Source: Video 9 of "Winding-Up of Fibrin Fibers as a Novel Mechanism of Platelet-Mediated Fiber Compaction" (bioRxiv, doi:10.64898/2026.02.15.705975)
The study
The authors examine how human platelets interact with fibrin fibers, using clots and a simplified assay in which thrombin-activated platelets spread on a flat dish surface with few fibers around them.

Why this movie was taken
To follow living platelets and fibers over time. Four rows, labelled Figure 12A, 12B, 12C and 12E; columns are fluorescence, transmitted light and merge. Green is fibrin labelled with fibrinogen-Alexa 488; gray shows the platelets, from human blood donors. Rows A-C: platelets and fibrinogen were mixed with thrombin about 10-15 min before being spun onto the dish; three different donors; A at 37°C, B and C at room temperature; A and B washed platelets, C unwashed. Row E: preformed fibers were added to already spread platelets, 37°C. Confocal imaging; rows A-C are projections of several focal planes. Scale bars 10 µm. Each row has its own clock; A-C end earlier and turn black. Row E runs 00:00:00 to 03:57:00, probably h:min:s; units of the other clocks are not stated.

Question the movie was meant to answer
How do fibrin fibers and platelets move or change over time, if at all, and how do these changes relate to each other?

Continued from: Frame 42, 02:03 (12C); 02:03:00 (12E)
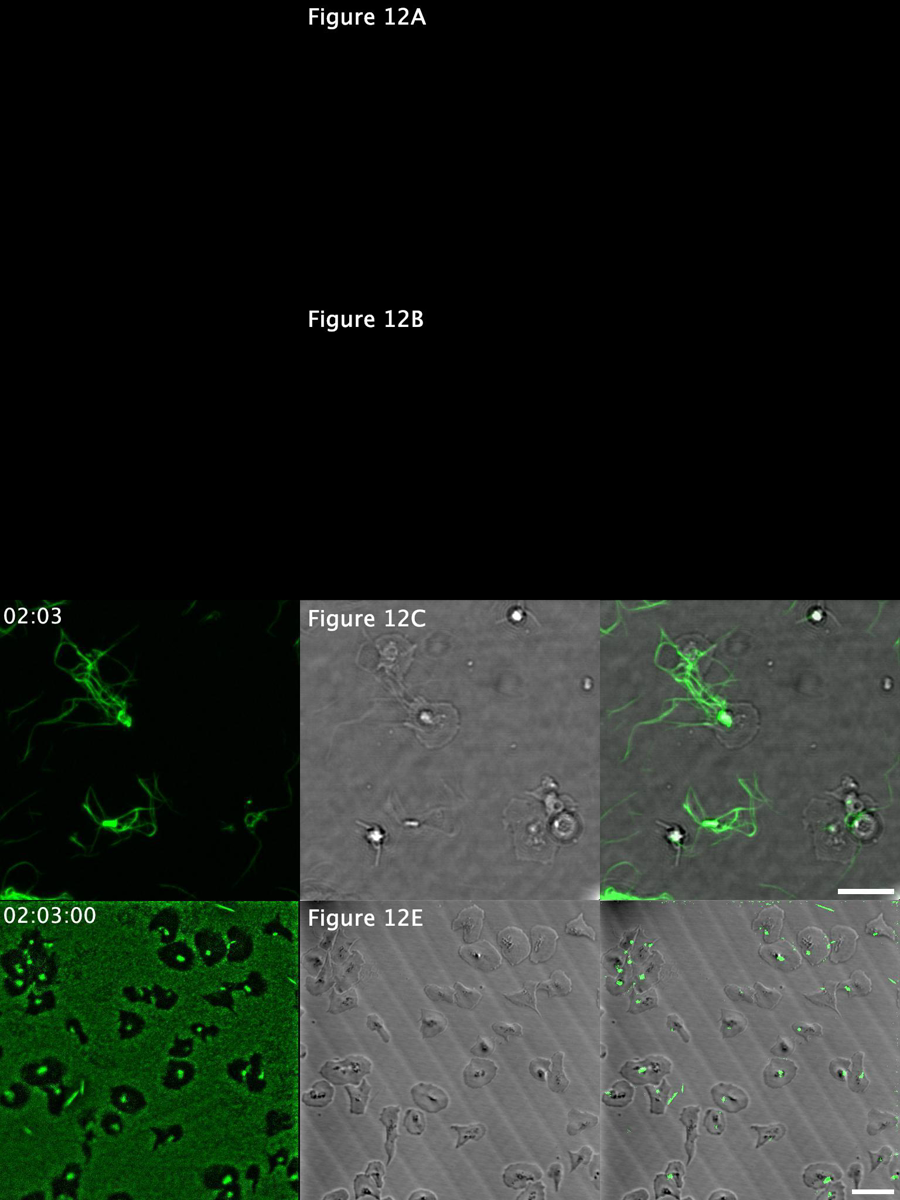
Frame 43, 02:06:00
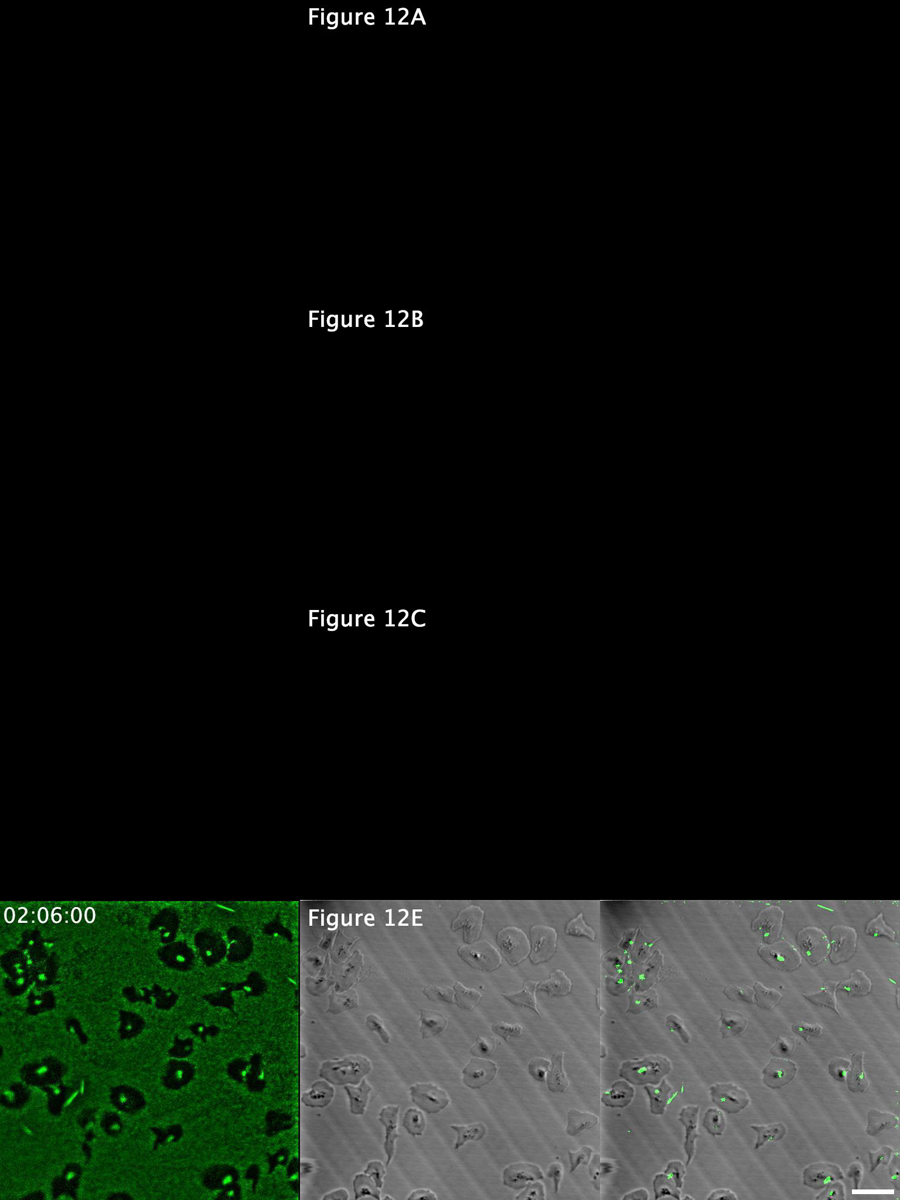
The 12E platelets keep their positions and outlines over these three minutes, while their compact fibrin deposits make only small turns and shifts over or near the cell centres. The extended fiber at one platelet's margin is still neither drawn inward nor bent. So far 12E has shown platelets doing more than retaining fibrin: they have condensed separate pieces, moved one small spot inward and turned several deposits, although none has reeled in a long fiber lying on the dish. A turning deposit needs a force that keeps acting, so passive adhesion alone cannot explain it; actomyosin is the probable source, but it is not labelled.

The 12C recording has ended. Up to its last frame, the platelet kept its gathered bundle without visible release or dissolution while its lamella continued to change shape. Whether the bundle was still under tension cannot be told without cutting it or blocking myosin.

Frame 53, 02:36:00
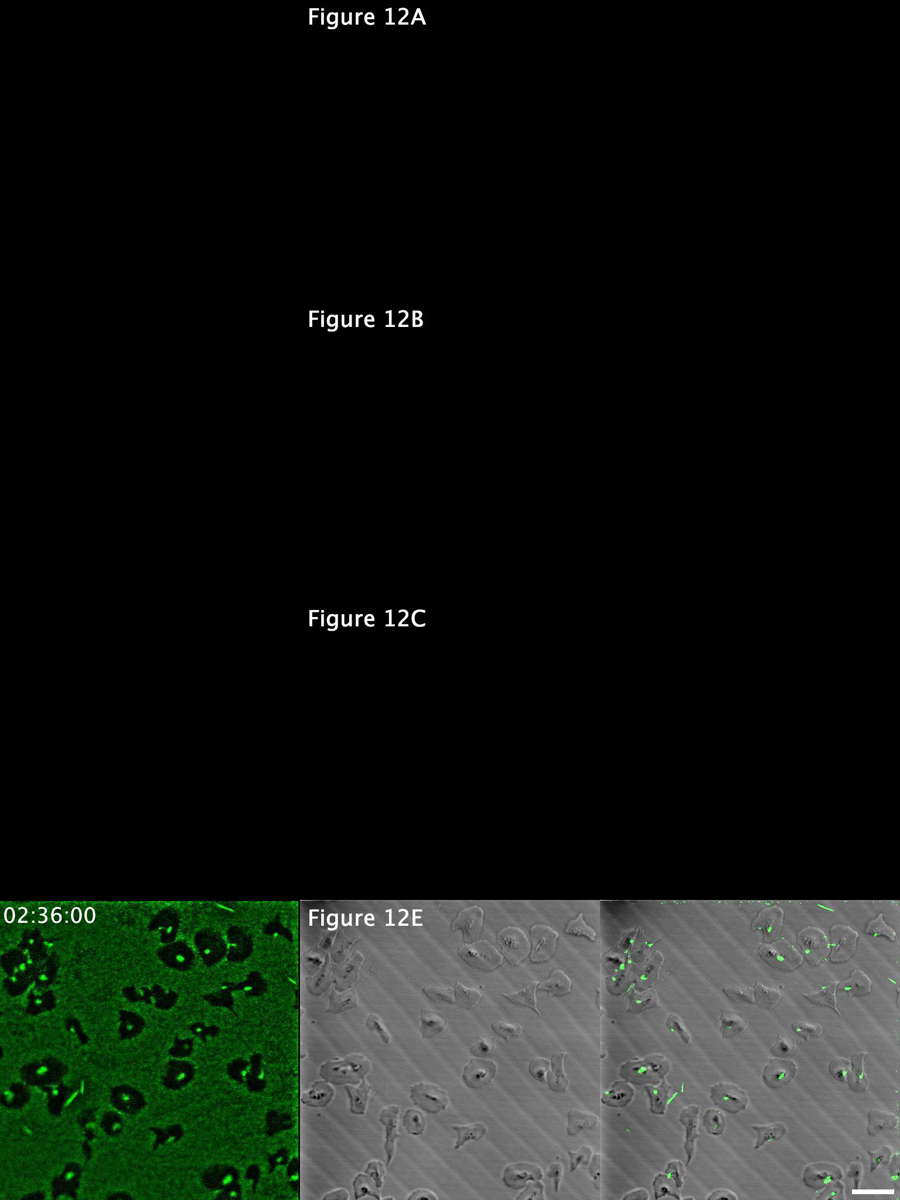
The 12E platelets stay spread in place, but their fibrin is on the move. Over this half hour at 37°C the elongated deposit turns about 210° counterclockwise as imaged, close to one full turn per hour, and a second platelet's deposit turns by a similar amount in the same direction while shifting about 1 µm. In a cluster of platelets, two deposits come together by about 02:18 and part again by about 02:36. Other deposits hardly turn at all, and fibers lying on the dish keep their angle, so this is not drift of the field.

Fibrin already packed over a cell centre is therefore still being driven, long after spreading has stopped. Probably it rides on actin and myosin that circulate under or around the centre. In other cells such swirling has a preferred handedness: fibroblast actin swirls anticlockwise (PMC9922260), and in an epithelial line myosin-containing rings turn the nucleus clockwise (PMC12387757). Whether platelets use the same mechanism cannot be seen here.

The fiber beside one platelet's margin has lain there straight and uncaptured for about an hour and a half, possibly because the dish holds it.

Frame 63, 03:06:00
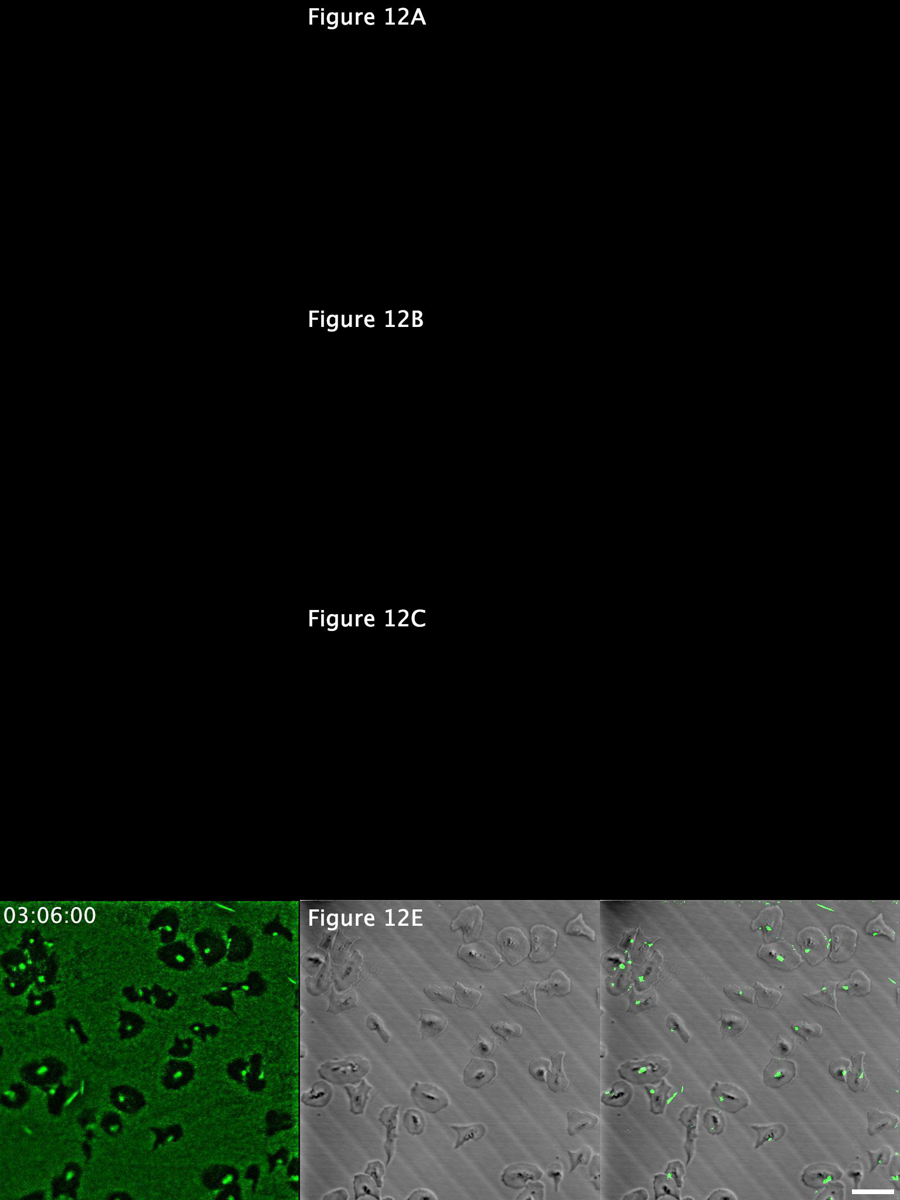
The 12E platelets go on turning their fibrin for another half hour without migrating or retracting. The elongated deposit turns a further 155° or so counterclockwise, and the one that had turned alongside it slows to roughly 90°. Over another platelet, a deposit shifts around near the centre instead of staying at one spot. The dark footprints keep matching the cell outlines and the total spread area is steady, so the turning needs no net change in cell shape.

Platelets also act on fibrin at their edges: a fiber caught at the border between two touching platelets bends its end into a hook over one of them by about 02:48-02:54, then straightens again by 03:00. By contrast, the fiber beside another platelet's margin remains straight after about two hours, and an extended fiber away from any spread platelet is just as immobile, although a short free fiber should drift or tumble. The dish therefore probably holds such fibers, and their immobility does not show that platelets have stopped pulling.

Neither deposits nor isolated fibers visibly dissolve, so there is no sign of substantial fibrinolysis.

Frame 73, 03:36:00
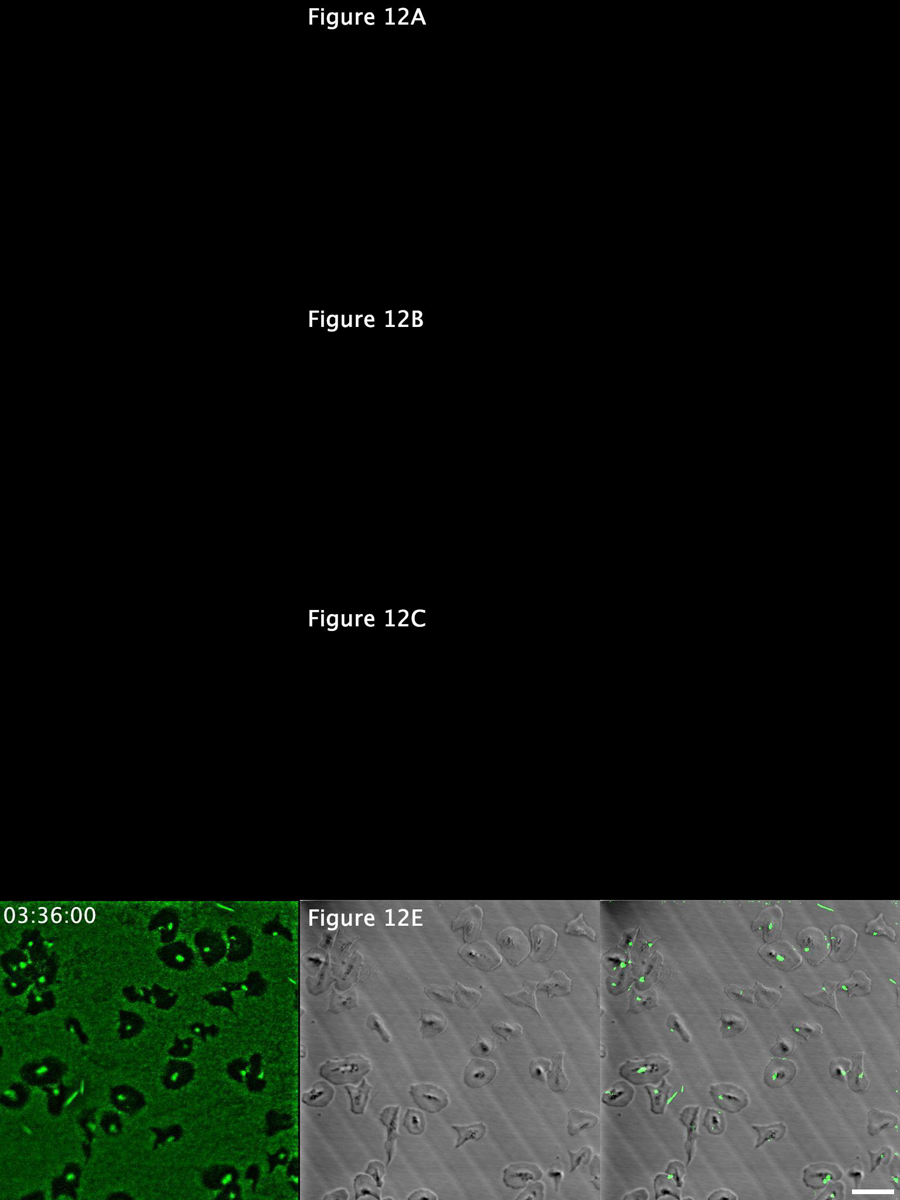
The 12E platelets still turn some of their deposits, and not all in the same direction. The elongated deposit turns about another 160° counterclockwise in this half hour, at its earlier pace. In a different platelet, a two-lobed deposit that had mostly rocked back and forth now turns clockwise by about 150°. Many other deposits hold their angle. The direction is therefore not fixed for every cell, although the largest and steadiest turns seen so far are counterclockwise. This mixture argues against drift or rotation of the dish and for forces generated by each platelet. The cells stay spread and their footprints in the diffuse fibrin(ogen) signal persist.

The straight fiber beside one platelet's margin is still uncaptured after about two and a half hours, and fibers away from cells are equally immobile. By contrast, an unattached particle or cell passes over the field at about 03:30 and is gone by 03:36, so loose objects do move here. This supports the idea that the dish holds the fibers, so their immobility says little about whether the platelets could pull them.

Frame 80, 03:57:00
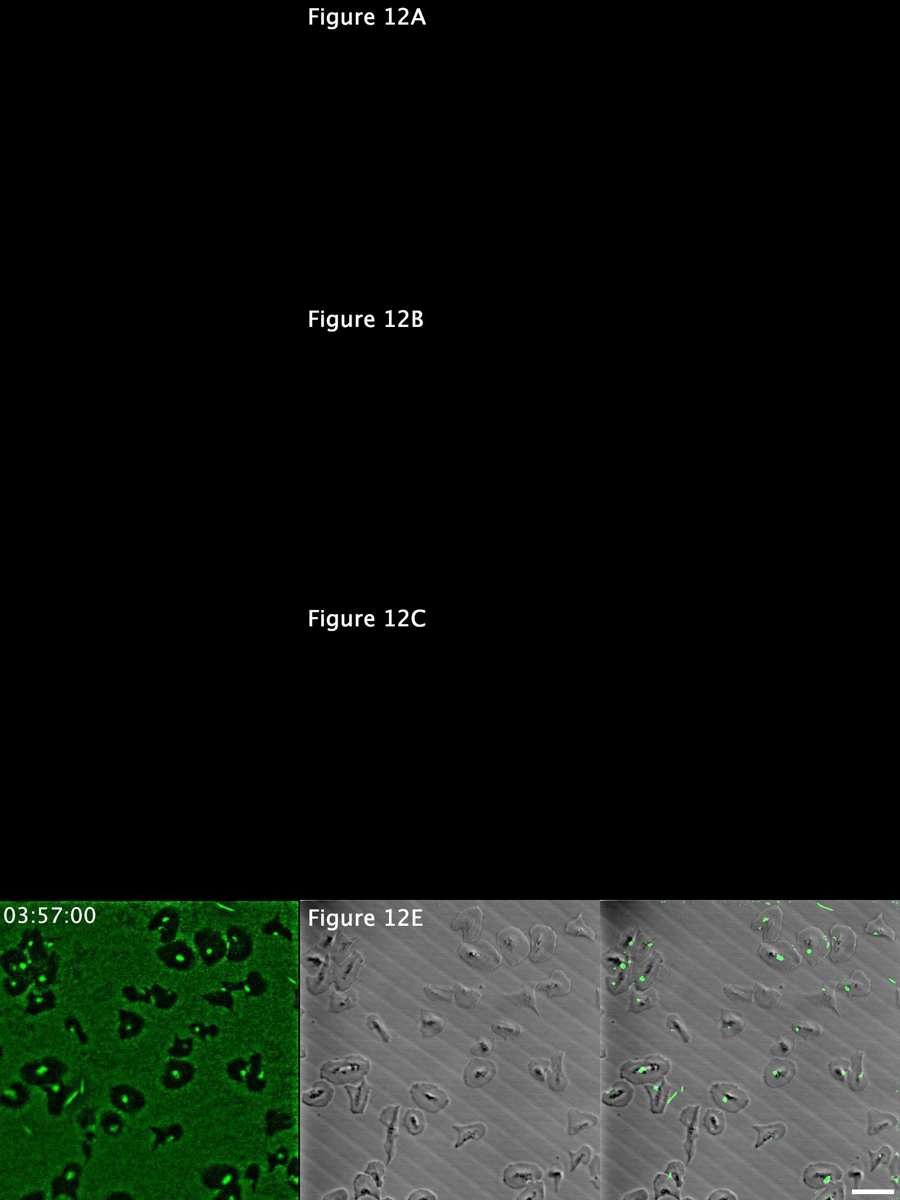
The 12E platelets end the recording spread in place but still moving their fibrin. The elongated deposit turns about another 160° counterclockwise in the last 21 minutes, for a total of more than three turns since the start. Another platelet's deposit, after its own long counterclockwise turning, slides about 2 µm across the cell, mainly at about 03:45. At the border between two touching platelets, the end of a bound fiber is drawn inward from the margin at about the same time. The straight fiber beside one platelet's margin stays uncaptured nearly three hours after it landed. Unattached particles or cells pass over at about 03:48 and 03:51 without displacing platelets or fibrin, so what remains is firmly held.

Across the movie, platelets gather fibrin toward their centres early, often coiling it as they do, and in 12E many then turn or shift the gathered mass for hours without migrating. This fits integrin-linked transport by an actomyosin system that pulls inward and also sideways, winding fibers into compact deposits. Neither actin nor myosin is labelled, so the motor remains a guess; blocking myosin while following the deposits' rotation would test it.

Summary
Thrombin-activated platelets spread on the dish, take hold of fibrin, pull it toward their thick centres, coil it there and, in many cells, keep turning it. This is probably αIIbβ3 linking fibers to actin flow and myosin II, none of which is labelled here. Each row keeps its own clock.

In 12A, one platelet packs a trailing fibrin patch over its centre; from about 30:00 to 42:30 the loose ends sweep clockwise around the focus and are absorbed, while the large mesh stays nearly still. In 12B, a strand thickens between platelet centres and knots form, mostly by 00:30, and a fiber is coiled into one knot by 00:57; the layout then persists to 01:33. In 12C, a looped fiber end moves from one platelet's margin to its central body by about 00:12 and is wound into a dense knob by about 00:39. The tip and body then draw back about 1.2 µm toward the bundle, swivelling 40-50°, by 01:30. Afterwards the fibrin holds still while the lamella keeps changing shape.

In 12E, separate fibrin pieces condense into central spots, partly within the first half hour, and one small spot moves inward between about 01:06 and 01:39. Several deposits then turn or shift until 03:57:00 while the platelets stay put.

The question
The movie answers it largely. Fibers move toward platelet centres, become compact and are often wound up: 12C (00:00 to 00:57), 12A (30:00 to 42:30) and 12B (to 00:57). A bundle with no spread platelet beneath it barely changes. In 12E, gathered fibrin also rotates over nearly stationary platelets. The clearest deposit turns counterclockwise as imaged by more than three turns in 03:57:00, and a second by more than one turn by 03:00:00. A few turn clockwise and several do not turn. Fibers stuck to the dish keep their angle, so this is not drift.

Platelets hardly migrate, and gathered fibrin is kept. Later edge remodelling in 12C (01:30 to 02:03) moves no fibrin, and 12E turning continues without net change in spread area, so fiber movement is not simply tied to edge movement. Long fibers lying on the dish in 12E are not captured, probably because the dish holds them. The movie does not show which molecules pull or turn the fibrin.

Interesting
1. Fibrin deposits rotate over spread platelets for hours in 12E, mostly counterclockwise in the clearest cases. Chiral actomyosin could cause this: fibroblast actin swirls anticlockwise (PMC9922260), and concentric actomyosin turns the nucleus of an epithelial line (PMC12387757). Rotation would wind and twist attached fibers, shortening them without cell movement. I am sure of the turning in the elongated deposits, less so in round ones, and unsure of the cause. Imaging actin and myosin with fibrin, with blebbistatin or low-dose latrunculin, would test it.

2. The 12C platelet's central body shifts with its fibrin toward the bundle while the deposit swivels (01:00 to 01:30). The fibers may pull back on the cell centre and, being anchored, may limit how far it can turn. I am moderately sure, from one cell. Laser-cutting the bundle should let the body spring back, and perhaps let the deposit turn freely.

3. The same platelet's margin alternates between lobed and smooth (01:30 to 02:03) while its central fibrin stays put. Edge actin may be largely uncoupled from the centre. I am fairly sure of the behaviour, but not of the cause. Imaging labelled actin and myosin, with and without Arp2/3 inhibition, would test it.

